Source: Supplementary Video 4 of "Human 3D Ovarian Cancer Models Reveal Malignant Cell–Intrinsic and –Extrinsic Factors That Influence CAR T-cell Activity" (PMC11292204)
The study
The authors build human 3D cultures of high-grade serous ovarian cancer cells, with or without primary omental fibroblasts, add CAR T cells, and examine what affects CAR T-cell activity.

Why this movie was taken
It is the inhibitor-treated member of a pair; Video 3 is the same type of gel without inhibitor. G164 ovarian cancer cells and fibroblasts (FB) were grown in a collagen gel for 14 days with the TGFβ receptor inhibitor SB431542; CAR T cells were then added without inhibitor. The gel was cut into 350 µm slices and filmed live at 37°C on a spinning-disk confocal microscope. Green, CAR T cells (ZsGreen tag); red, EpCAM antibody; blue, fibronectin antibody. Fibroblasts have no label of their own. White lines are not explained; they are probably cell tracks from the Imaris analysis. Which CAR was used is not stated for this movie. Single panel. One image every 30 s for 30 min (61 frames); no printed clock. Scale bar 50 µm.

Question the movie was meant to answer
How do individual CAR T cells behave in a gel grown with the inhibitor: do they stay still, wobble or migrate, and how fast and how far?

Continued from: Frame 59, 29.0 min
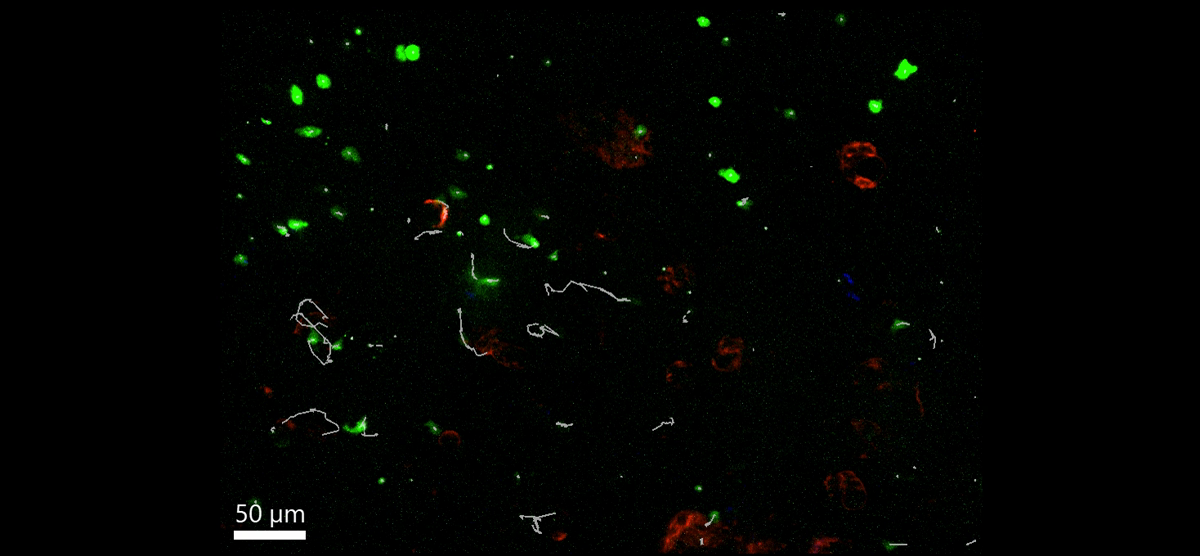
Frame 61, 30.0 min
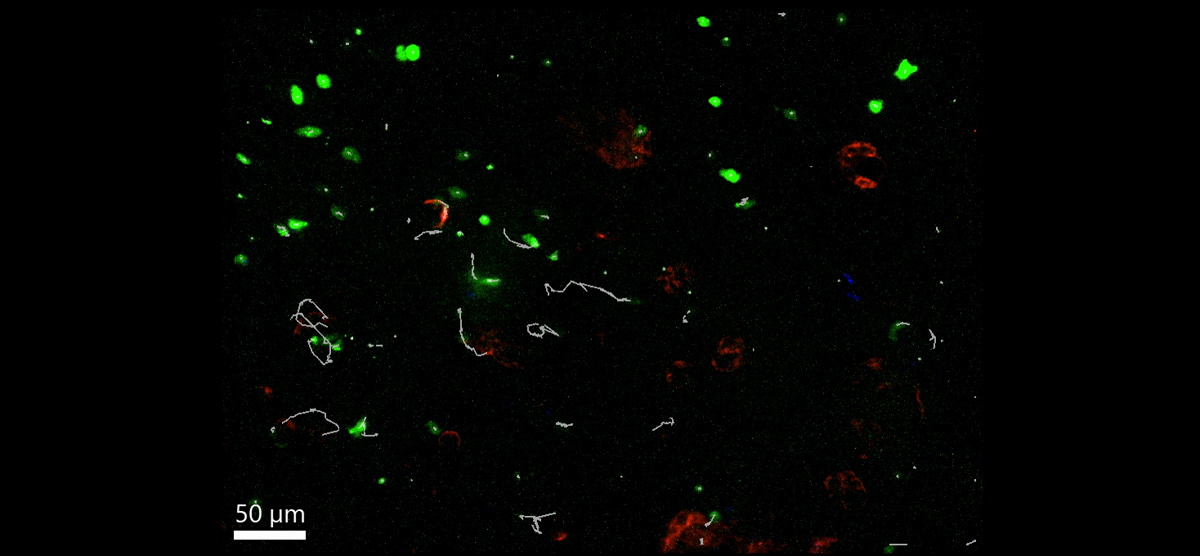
The CAR T cells end the half hour mostly reshaping in place. The wedge-shaped cell draws in its side process and becomes compact and more upright, probably by local actomyosin contraction, without travelling. Beside the small EpCAM-positive fragment, the compact T cell shrinks to a small bright spot while fainter signal appears between it and its neighbour. It may be stretching toward that cell or moving partly out of the plane. The T cell near the right-hand curved track dims and bends into a crescent in place.

Over the movie, most T cells stay still, some wobble, and a few migrate at roughly 3-5 µm/min, with brief bursts near 10 µm/min. Because cells switch between pausing and crawling, these look partly like states rather than fixed types. The gel therefore permits migration, but only comparison with the untreated gel can show whether TGFβ receptor blockade increased it. The EpCAM ring persists with little T-cell overlap, and I saw no clear killing.

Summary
In this rebuilt ovarian tumour, ZsGreen CAR T cells move through collagen among EpCAM-positive cancer cells. T cells in such gels generally crawl by actin protrusion and rear contraction. The gel was grown under TGFβ receptor blockade and showed only sparse fibronectin; fibroblasts were unlabelled.

Most T cells, especially rounded ones, held position for the full 30 min: of 32 signals that could be followed, 27 stayed within 5 µm of their start. The wedge-shaped cell reshaped constantly and ended about 12 µm away. A minority migrated in bursts. The crescent-shaped cell advanced about 25 µm by 8.5 min, then mostly paused. T cells circled the small cancer fragment from 0.5 to 10 min; one crossed it and entered the lower loop by about 12 min. The lower-left arc cell travelled until about 18.5 min and then stopped. A slender cell followed the zigzag track at 13-22 min and again at 25-28 min, and a faint cell crept about 20 µm along the central EpCAM cluster's edge between 10 and 26 min. From 25 min, most bright active cells only reshaped. T-cell overlap on the EpCAM ring declined from about 7 min, with a partial recovery at 15-18 min, and was weak by the end; I saw no clear killing.

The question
The movie answers this well for single cells. All three behaviours are clear: many cells stay still (compare 0 and 30 min), some wobble (the lobed bright cell, and the wedge-shaped cell between slow shifts), and a few migrate. Migrants moved at roughly 3-5 µm/min, with brief bursts above 10 µm/min (the right-hand cell, 22-23.5 min). Net distances were about 25 µm for the crescent-shaped cell (0-8.5 min), 40 µm for the arc cell (0-18.5 min) and 60 µm for the zigzag cell (0-30 min); looping cells travelled far but ended near their start. These speeds resemble resident CD8 T cells in ovarian tumour slices, with a median of about 4 µm/min in stroma [PMC4600956]. They are in-plane values, and faint cells are often lost.

In the paired untreated gel (Video 3), fibronectin forms a nearly continuous band, and about 95% of T-cell signal lies at the band or outside it. Here T cells are dispersed among cancer cells and no such band is in view. This fits a fibronectin-rich barrier that blockade removes, but one field of each, possibly at different distances from the gel edge, cannot prove it.

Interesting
First, the brightest T cells rarely travel: the nine brightest followed signals all stayed within about 3 µm of their start, while many migrants are dim. Bright cells could be differently activated, poorly viable or simply better focused. I am moderately sure of the pattern and unsure of its cause; volumetric tracking with viability and activation markers would test it.

Second, T cells repeatedly follow cancer-cell edges: around one fragment, to which one returns (0.5-10 and 25-30 min), and along the central cluster (10-26 min). This could be antigen-guided scanning or steering by local collagen. My confidence in guidance is low to moderate; antigen-negative targets, untransduced T cells and collagen reflection imaging would separate these.

Third, the EpCAM ring loses its far side within about 3 min and ends as an arc along the side the T cell had contacted. Contact might deform the cancer cell or redistribute EpCAM. No other EpCAM outline I compared faded so fast, but several dimmed over the half hour, so focus or bleaching may contribute. Confidence is low; z-stacks with a membrane dye, a caspase reporter and T-cell calcium imaging would test for deformation, killing and engagement.

